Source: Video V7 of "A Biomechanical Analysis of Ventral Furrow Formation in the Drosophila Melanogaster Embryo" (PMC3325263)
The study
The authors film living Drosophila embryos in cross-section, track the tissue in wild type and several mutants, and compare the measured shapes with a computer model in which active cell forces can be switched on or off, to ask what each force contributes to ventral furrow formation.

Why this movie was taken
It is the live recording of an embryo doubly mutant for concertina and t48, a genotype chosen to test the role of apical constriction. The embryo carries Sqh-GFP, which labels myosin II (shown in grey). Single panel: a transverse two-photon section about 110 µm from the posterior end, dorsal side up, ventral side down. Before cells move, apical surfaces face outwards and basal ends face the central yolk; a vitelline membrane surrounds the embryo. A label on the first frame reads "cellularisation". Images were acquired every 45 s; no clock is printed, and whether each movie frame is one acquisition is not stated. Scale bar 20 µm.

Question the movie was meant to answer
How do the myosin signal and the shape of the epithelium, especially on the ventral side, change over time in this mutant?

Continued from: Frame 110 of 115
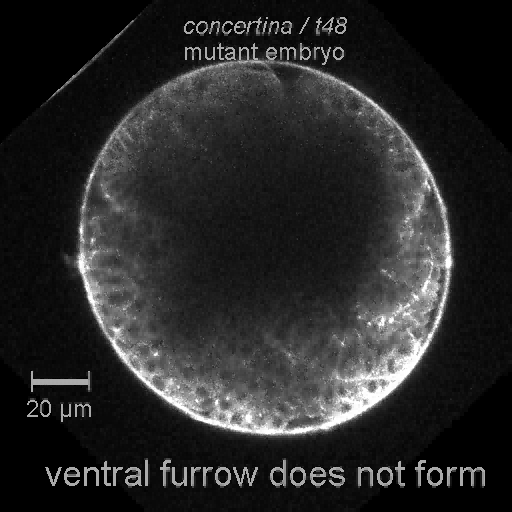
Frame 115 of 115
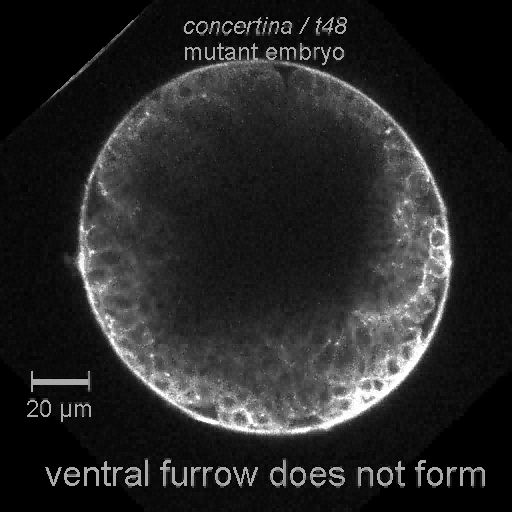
The uninternalised cells remain at the surface to the end of the recording, and on the more myosin-rich flank they now sit as a superficial layer over deeper tissue. The curved Sqh-GFP line from the last note persists and smooths out along its upper part, while round cells about 5–7 µm across gather between it and the vitelline membrane. That persistence favours a true interface, such as a fold wall or the apical surfaces of ectoderm beneath loose cells, over a passing contact. The line nearer the ventral side instead fades among round profiles, so only one of the two lines I described was lasting.

Beside the midline, a few cells also become round with bright cortical myosin, and a small pocket widens next to them. Mitotic rounding remains plausible, but no division is resolved.

The dorsal indentation has shrunk to a notch about 7 µm wide, and no central furrow forms. Basal myosin loss and late cortical myosin therefore do not suffice for invagination here, consistent with a need for coordinated apical constriction.

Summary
Membrane furrows tipped with myosin II partition the embryo into columnar cells; in wild type, the mesoderm then shifts myosin from base to apex, constricts and invaginates. Concertina and T48 promote the apical step. Times assume one 45 s acquisition per frame.

From 0 to about 20 min (frames 1–28), a continuous Sqh-GFP front moves inward with smoothly rising speed, fastest ventrally (about 1 µm/min by the end), and reaches about 22 µm there. Ventral basal myosin then fades: it halves by about 22 min (frame 30) and is almost gone by 28 min (frame 39), over about a quarter of the circumference. The flanks and dorsal side halve about 7 min later. Ventral cells peak at about 26 µm near 26 min (frame 35), then shorten to about 20 µm by 33 min (frame 45) as other cells still lengthen. The remaining basal myosin fades to a faint dotted line by about 35–38 min (frames 48–51). The ventral surface stays round throughout this time.

From about 40 min (frame 54), the epithelium peels from the vitelline membrane and buckles irregularly, with a transient dorsolateral cleft at 51 min (frame 69). Uninternalised ventral cells lose columnar order, and round cells with cortical myosin occupy the surface until 85 min (frame 115), probably while germ-band movements or folds shift tissue through the section.

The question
Ventral basal myosin disappears first, without a ventral-specific apical gain, flattening or central furrow; the cells shorten and later become rounded and disordered. Frames 25–39 show the basal loss, 35–45 the shortening, and 54–115 late, uneven cortical myosin with off-centre folding.

The authors' wild-type movie shows the contrast. There, apical myosin builds up ventrally while the basal band is still present, and the cells lengthen from about 22 to 32 µm as a furrow begins. The basal band then clears within about 3 min, over a zone of similar width. In the mutant the clearing takes about 10 min, and the rim brightens all around rather than ventrally.

The movie answers clearly for basal myosin and for the missing furrow in this section. It answers only partly for apical myosin, because the nearly saturated vitelline rim hides the apical surface until gaps open. It supports a need for apical constriction, but one embryo of each genotype and one plane cannot prove it or exclude weak constriction.

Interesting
1. Basal myosin release is regional and appears separable from apical activation. Ventral cells release it about 7 min before their neighbours, over the same width as in wild type but more slowly, so mesodermal patterning may start release independently of Concertina and T48 while apical activation speeds it. I am fairly confident of the pattern, less so of its cause. Image Sqh-GFP with a membrane marker in *twist*, *snail* and double-mutant embryos.

2. Ventral cells shorten by 5–6 µm without furrowing (frames 35–45) while the surrounding epithelium lengthens. Softened bases may yield to displaced yolk, or the cells may shorten actively. The shortening is fairly certain, its mechanism a guess. Measure cell volumes in 3D, and block lateral and dorsal ingression locally by laser or optogenetics to see whether ventral cells still shorten.

3. Surface cells round up, and bars then dots of myosin follow (frames 73–89). Mesoderm cells may divide on schedule despite remaining outside, but tissue drift or epithelial breakdown could look similar; confidence is low to moderate. Add histone-RFP and a mesoderm marker, track cells in 3D, and repeat in a *string* mutant background.

